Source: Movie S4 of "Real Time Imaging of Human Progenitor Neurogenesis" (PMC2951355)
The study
The authors use time-lapse microscopy and immunostaining to follow human neural progenitor cells (hNPCs), derived from fetal cortex (89 and 94 days gestation) and expanded for 20 weeks or more as neurospheres. They study the cells both dissociated and in whole neurospheres.

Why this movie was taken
It belongs to the whole-neurosphere experiments, where cell-cell contact is kept. Cells infected with a GFP lentivirus were mixed 1:500 with uninfected, passage-matched cells and allowed to reform spheres, so that single cells can be seen among unlabelled neighbours. Spheres were seeded on poly-L-lysine and laminin without growth factors. Single greyscale fluorescence channel: bright signal is GFP filling the soma and processes of labelled cells; unlabelled cells are not visible. The methods give one image every 3 minutes for 2 or more days; the exact span of this clip is not stated, and no clock or scale bar is visible in the two frames supplied.

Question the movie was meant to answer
How does an individual labelled progenitor within a neurosphere behave over time, in its soma, its processes and any progeny?

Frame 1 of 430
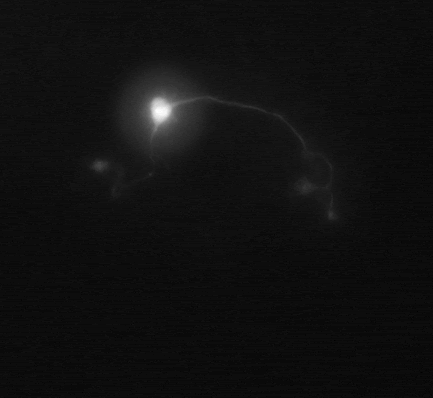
A single human cortical progenitor, or an early descendant of one, sits within a neurosphere whose other cells carry no GFP and so stay invisible. Cytosolic GFP fills its soma and processes, so the label reports shape and lineage but not cell identity. In fetal cortex, radial glial progenitors keep long processes that anchor them and guide migrating neurons. Their nuclei shuttle along this axis with the cell cycle, and they divide to renew themselves or to produce neurons or intermediate progenitors. Here, laminin gives integrins a substrate to grip and growth factors are withdrawn, which generally favours differentiation, while neighbour contacts are preserved. The experiment asks whether such a cell moves its soma, remodels its processes or divides, and what its progeny do.

At the start the cell is in interphase and already polarised: a compact, tapering soma gives off two processes. One is long and curved, seems to fork far from the soma, and ends in small swellings, possibly growth cones. The other is thinner and winds to faint, blurred endings, probably because they lie at another depth in the sphere. This bipolar form would suit a radial glia-like progenitor, but also a young migrating neuron; a single frame cannot separate them.

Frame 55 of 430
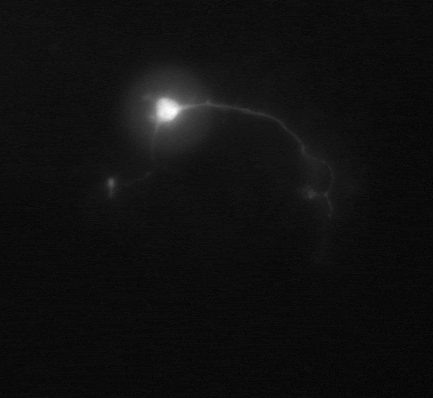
The cell is shifting its weight toward the long process. Its soma has crept less than one body width that way, and its taper, first drawn out toward the thin process, now points into the long one. The far bends of the long process stayed put, so this is real movement rather than drift of the sphere. Probably microtubules and actomyosin are drawing the nucleus and cytoplasm forward, as in other migrating neural cells, but the step is too small to call translocation.

The endings are remodelling in opposite directions. The thin process steadily pulls in its hooked tip, whose swelling ends as a compact knob closer to the shaft. Beyond the fork, the long process gains a faint extension, probably new growth out of focus, though an existing branch coming into view is possible. Late in the interval, short, faint protrusions appear on the soma's rear, suggesting active membrane there. The soma neither rounds up nor divides, and its identity stays open.

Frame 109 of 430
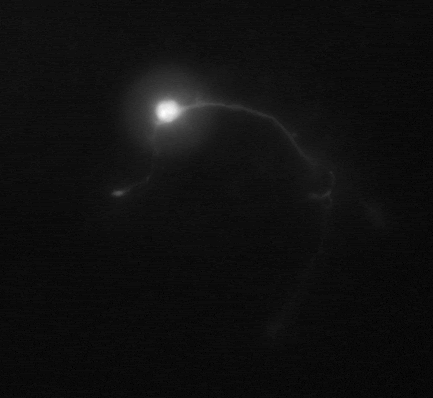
The cell is now investing in its long process while its soma holds still. The faint extension beyond the fork advances at nearly every step, ending about three to four soma widths farther out behind a diffuse, swollen tip. Such steady progress favours real growth over an existing branch drifting into focus, and fits a growth cone pulling on its substrate while microtubules extend behind it. A second faint branch emerges near the far bend partway through, pushes outward, then slows. Meanwhile the short side branch at the fork dims and loses its swelling, so the cell may be favouring the new branches over the old one.

The thin process loses its slack: its tip shifts and draws back slightly, narrowing into a spindle in line with the shaft, probably under tension. The soma's rear protrusions vanish early, so they were transient probes. The soma becomes rounder but keeps both processes and its size, giving no sign of mitosis, and its earlier creep has not become migration.

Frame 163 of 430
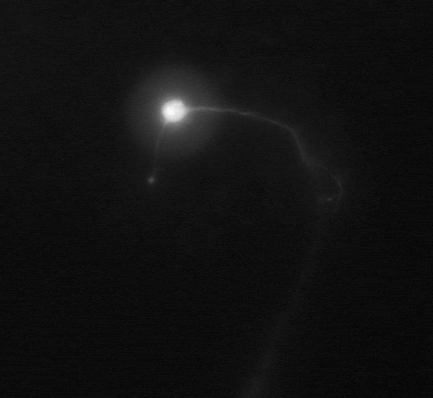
The cell is concentrating its outgrowth in one leading branch while giving up competing endings. The main extension beyond the fork advances throughout, with its broad, blurred tip reaching the field edge, so its final length is hidden. The second faint branch barely gains ground, then withdraws: its tip draws back step by step to the fork and is gone by the end. The old side branch shortens but persists. This corrects the earlier idea that new branches are favoured over old ones: only one is winning.

The thin process retracts in two phases. Its spindle-shaped tip draws in slowly, then within about 10 minutes collapses to a round knob on a shorter, straighter shaft. Such a snap suggests lost adhesion under actomyosin tension.

The soma creeps about a quarter of its width toward the long process, whose near shaft straightens while its bend shifts outward, perhaps pulled by the advancing branch. The cell neither divides nor truly migrates.

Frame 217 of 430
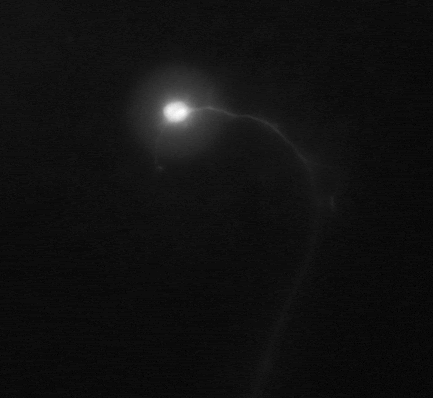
The cell is settling into one dominant process, which now seems to carry tension along its far half. The sharp bend there smooths into an even arc that runs straight into the leading extension, while the looped side branch at the fork collapses to a short stub. This fits a leading branch pulling its shaft taut as a weaker branch loses adhesion. The swollen tip is no longer visible at the field edge, so the growth cone has probably moved on beyond view, and its advance can no longer be measured.

Nearer the soma, the shaft develops a gentle wave, so tension is not uniform. Small spurs appear along this process and vanish, probably brief filopodial probes.

The thin process pauses, shortens in one early step, then holds its length. Its knob shrinks and its shaft dims and bows, suggesting slack and thinning, though a focus shift could add to the dimming. The soma elongates slightly along the long process but barely moves, with no sign of division.

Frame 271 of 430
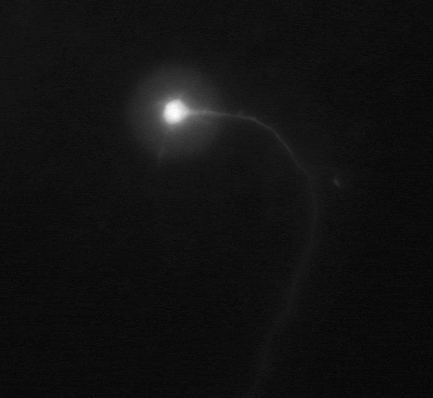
The cell keeps its one dominant process and now pulls the near half of it straight, as if tension from the leading branch reaches the soma. The gentle wave in that shaft is mostly gone midway through the interval and does not fully return. The soma loses its elongation and becomes rounder, with a broad cone at the base of the long process, but hardly moves. Cytoskeleton is probably being reinforced at that base without nuclear translocation.

The thin process also straightens, keeping nearly its full length while its end knob blurs into a faint streak late on. This weakens the earlier reading of slack: it is still anchored and probably under tension, though thin. The side-branch ending near the fork persists as a small, shifting remnant, so it is not fully withdrawn. Swellings show briefly on the leading branch, perhaps cargo or local bulges of membrane.

Short, faint protrusions come and go on the soma from about a third of the way through, suggesting renewed probing. The cell does not divide.

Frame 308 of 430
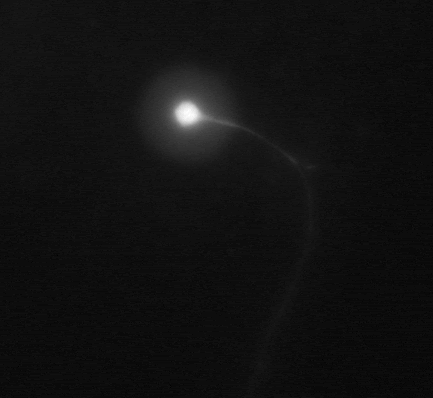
The cell lets go at its rear and lurches forward, its fastest soma movement so far. For most of the interval the soma holds still while the thin process dims and the near shaft again sags below its bend. Over the last 12 minutes the soma moves almost half its width toward the long process, ending with a jump of more than a quarter width in a single step. The leading branch stays nearly in place, so this is not drift of the whole field.

The order of events supports the earlier view that the thin process was an anchor. It is still faintly visible while the soma eases forward, then is lost to view as the soma's rear corner rounds off, and the largest jump follows one step later. Release therefore probably preceded the main lurch, although the moving soma may have dragged it free and a strand too thin to detect could remain. The near shaft snaps from a bent course to a shorter, gently curved one. Movement of the soma alone should have slackened it, so a lateral attachment at the bend probably released too.

The side-branch ending straightens into a thin strand, then draws in to a stub at the fork. The soma stays whole, with no division.

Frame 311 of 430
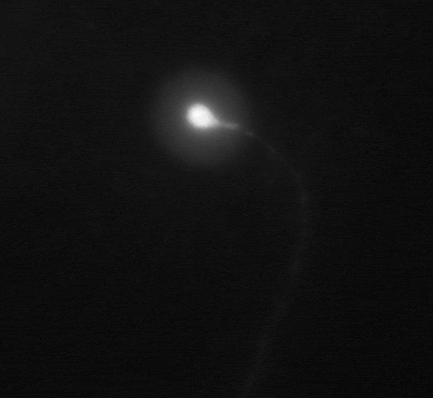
The cell is still recoiling toward its long process while it empties the near shaft. The soma advances about another half width in three steps that get smaller, as expected when stored tension relaxes after an anchor is lost, and becomes a teardrop pointing into the process. The far bend shifts inward and flattens, which supports the earlier idea that the shaft lost side attachments.

The side-branch stub at the fork disappears in the first step. A thick, blunt swelling appears just short of where it stood and runs back toward the soma, ending about a soma width away. The shaft left behind is thin, faint and beaded, but can still be traced into the leading branch. The cell is probably withdrawing the old branch's cytoplasm and membrane; the fork itself sliding back along the shaft would look similar. In migrating neurons, a swelling often forms ahead of the nucleus, but this one travels backward, so retraction fits better. The soma has not divided.

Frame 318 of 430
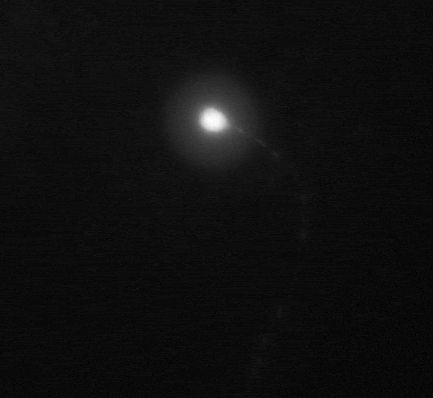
The cell now looks as if it is entering mitosis, though it has not divided. Its soma takes back the blunt swelling within the first step, then loses its teardrop taper and becomes a compact, mildly oval body. It keeps advancing by a little under half a width, more slowly than in the first lurch.

Meanwhile the long process empties into a thin thread of beads that travel toward the soma along the old path, many by about half a soma width or more per 3-minute step, leaving gaps in the far part. Cytoplasm and membrane are therefore draining into the soma, probably carried by dynein or by contraction of the strand. A thread too thin to detect may join the beads, although the gaps could hide a break.

Human basal radial glia jump shortly before dividing, into the thicker process when they have two (PMC11098750), apparently using myosin II and ROCK (PMC6710321). In human fetal radial glia, the basal fibre thins to varicosities during mitosis as cytoplasm streams to the soma (PMC5290330). This sequence fits both, so my purely elastic recoil explanation may be incomplete. Beading can also signal degeneration, but the soma stays smooth and bright, without blebs.

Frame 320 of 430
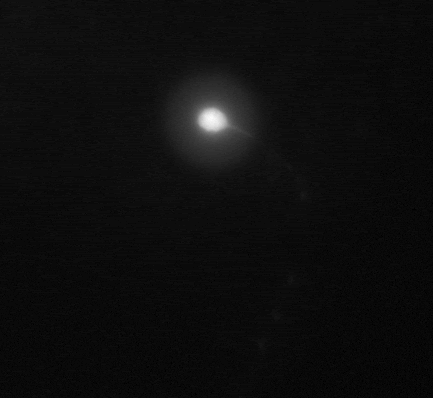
The cell is still gathering cytoplasm from its long process into a soma that has stopped advancing. The beads keep travelling inward along the old curved path, by about two thirds of a soma width per frame around the bend and about a third at the far end. The nearest ones converge on the process base, leaving a short, smooth taper with only an extremely faint thread beyond it. They are probably packets of membrane and cytoplasm carried inward by dynein or by contraction of the strand. A whole process reeling in along its own track would look similar, so whether a thin fibre stays in place is unresolved.

The soma keeps its compact, mildly oval shape and its size, with no cleavage furrow. That would suit a cell rounded up before anaphase, although unlabelled chromosomes leave the stage open, and any incoming cytoplasm is too little to enlarge it measurably. Its smooth, bright outline still argues against degeneration.

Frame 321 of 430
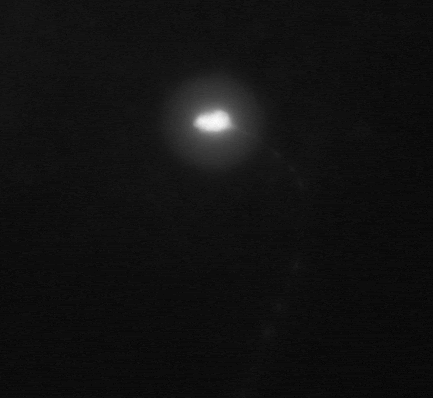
The cell is most likely in anaphase, starting to split along the axis of its long process. In a single step, the soma goes from a mild oval to a body about a quarter to a third longer and slightly narrower. Both ends move outward, so this is stretching in place, not another forward lurch. A shallow notch appears on one flank, between a blunt lobe that carries the process and a more pointed lobe at the rear. Anaphase spindle elongation with early one-sided furrowing would produce this; chromosomes are unlabelled, so a brief cortical contraction remains possible. This strengthens the mitosis reading.

If the notch deepens, the front daughter would probably inherit the process. That process still feeds inward: its far beads advance by up to half a soma width along the old path, while the basal taper shortens and fades. The lobes are still joined, so there are no separate daughters yet.

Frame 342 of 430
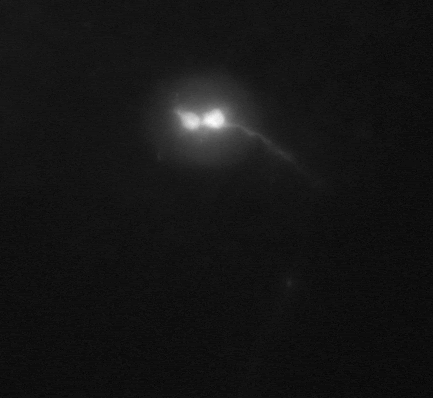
The progenitor has divided, and its two daughters are spreading again. The one-sided notch becomes a full cleft within a few frames, which confirms anaphase. The daughters round up and shift together about a third of a soma width back from the process, joined at the end by a narrow neck, probably the midbody bridge, although simple contact would look similar.

The inflow of beads slows and stops as the cleft forms. A thin thread can then be followed round the bend to the field edge, so a fibre survived mitosis rather than being wholly reeled in. In human fetal radial glia, the thinned fibre likewise stays with one daughter and refills after cytokinesis (PMC5290330).

The front daughter inherits the process: GFP refills it from the base almost as soon as the cleft forms, ending in a broad, faint tip near the old bend. Beyond the bend the movement reverses. GFP in the far thread draws away from the soma and gathers into a bright spot, while the stretch just past the bend fades below detection. The front tip diverges outward from this old track, suggesting new growth, so the far fibre may be severed or only thinned.

The rear daughter, about a tenth smaller and dimmer, first puts out faint whiskers, then builds a tapered process pointing away from its sister. Inheritance is thus unequal, but fate cannot be read from GFP.

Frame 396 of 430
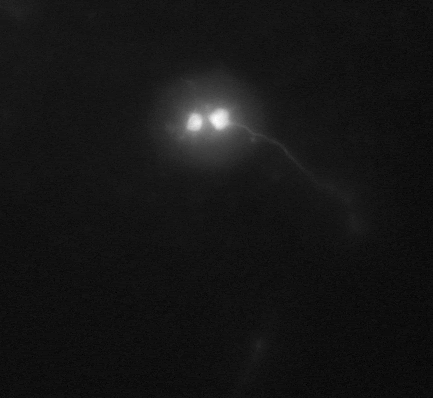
The daughters are letting go of each other without moving apart: the front one keeps extending its process, while the rear one reorganises its shape. The bright neck between the somata fades late, leaving a narrow dark gap, yet the distance between their centres ends almost unchanged after a slight approach. This is consistent with abscission, although a thin midbody bridge could persist below detection, and rounding of the somata would also open a gap.

The front daughter's tip first advances outward. Late on it forks, and by the end only the arm turned to run beside the old fibre's course remains clear. This looks like growth cone steering, with one arm stabilised and the other withdrawn or out of focus.

The rear daughter gives up its taper early and becomes compact, so that process was not a stable new axis. Faint, shifting wisps appear around the pair later, though their owner is unclear.

The spot on the far fibre keeps moving away from the soma, by about one and a half soma widths, then slips nearly another width within a few frames late on. A faint thread trails behind it on the old path but stops short of the front daughter's process. Because that path could be traced just after cleavage, this is probably the old fibre rather than another labelled cell. Its contents may be recoiling toward a distant anchor or being carried outward.

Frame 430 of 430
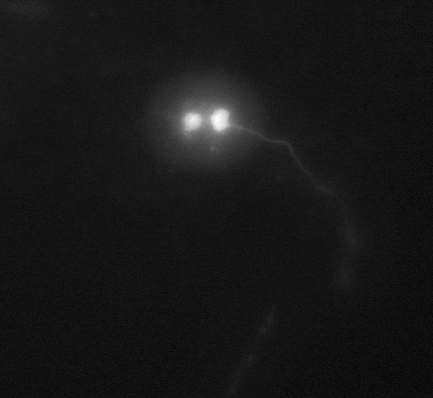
The front daughter is driving its inherited process farther out, while the rear daughter still fails to hold one. The front growth cone first creeps and spreads, then turns and advances quickly, gaining nearly three daughter-soma widths overall, mostly late. Such pausing before turning probably reflects sampling of adhesions, then microtubules entering the favoured side. The near shaft pulls straighter up to a sharpening bend, suggesting tension against a lateral attachment there.

The rear daughter sends a thin, knob-tipped process backward about two soma widths, which then fades and vanishes, leaving short, lumpy protrusions. Retraction is likely, though loss of focus is possible. Both somata stay put.

The old far fibre regains signal nearer the soma: a second spot appears on its faint thread more than a soma width behind the first and then stays. This weakens a simple recoiling remnant, since refilling or redistribution of contents along a surviving thread fits better. The front daughter's tip does not rejoin it. It grows well to one side, and no link between the two is visible.

One division has thus left daughters of unequal polarity, but their fates remain unknown.

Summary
A human cortical progenitor, its shape reported by cytosolic GFP, remodels into one dominant process, jumps toward it and divides. Times assume the stated 3-minute interval, giving about 21.5 h. Over the first 8 h (frames 1–163), the cell extends a leading branch out of view while its thin opposite process shortens to a knob. Competing growth cones, adhesion and actomyosin tension would explain this selection. Its soma only creeps until about 15.3 h (frames 304–308), when the thin process disappears and the soma lurches forward, moving about 1.3 widths by frame 318. The long process meanwhile thins into beads that travel into a compact soma. At about 16 h (frame 321), the soma elongates and notches, then cleaves within a few frames. The bead inflow stops as the cleft forms. The front daughter inherits the process and refills its near part, but by frame 430 extends it on a new course beside the old far fibre. The rear daughter grows processes but keeps none long. Both somata stay close to where they formed.

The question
The movie partly answers the question. It clearly shows one labelled progenitor within a sphere choosing a dominant process (frames 1–163), translocating its soma abruptly (304–318) and dividing into two GFP-filled daughters (321–342). It also shows unequal process behaviour: the front daughter holds and extends a long process, while the rear daughter loses its attempts (342–430). A thin thread could be followed along the old path just after cleavage, so a fibre outlasted mitosis, but its stretch past the bend then faded and the far part may have been lost to the daughter. The movie does not show what the daughters become. GFP carries no fate information, and about 5 h after division is too short to judge by shape. One cell cannot show how typical this is.

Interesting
1. The soma jumps about 40 minutes before cleavage, toward the process it later gives to one daughter. Human basal (outer) radial glia do this too, into the thicker process when they have two (PMC11098750). By contrast, the symmetrically dividing cell in the study's Movie S3 retracts both processes completely and rounds up without an obvious jump. Confidence is moderate, since loss of the rear anchor could produce passive recoil. Blebbistatin, laser cutting of the rear process, and staining for HOPX and SOX2 would separate these.

2. Beads drain from the process before division, stop at cleavage, and the near part refills while contents of the far part move outward. Radial glia in human fetal cortex thin their fibre to varicosities as cytoplasm streams to the soma, then re-expand it in one daughter (PMC5290330), so the cell may conserve a track for quick regrowth. The reversal is clear, but here the new tip leaves the old track. A membrane-targeted label with a microtubule reporter and z-stacks would show whether the far fibre is cut or only thin.

3. Cleavage separates a front daughter with the process from a rear one about a tenth smaller and dimmer. It is tempting to read this as biased fate, but in human basal radial glia process inheritance did not predict which daughter stayed a progenitor (PMC11098750), and focus affects apparent size. Volumetric imaging, longer tracking and staining both daughters for SOX2, TBR2 and βIII-tubulin would test it.

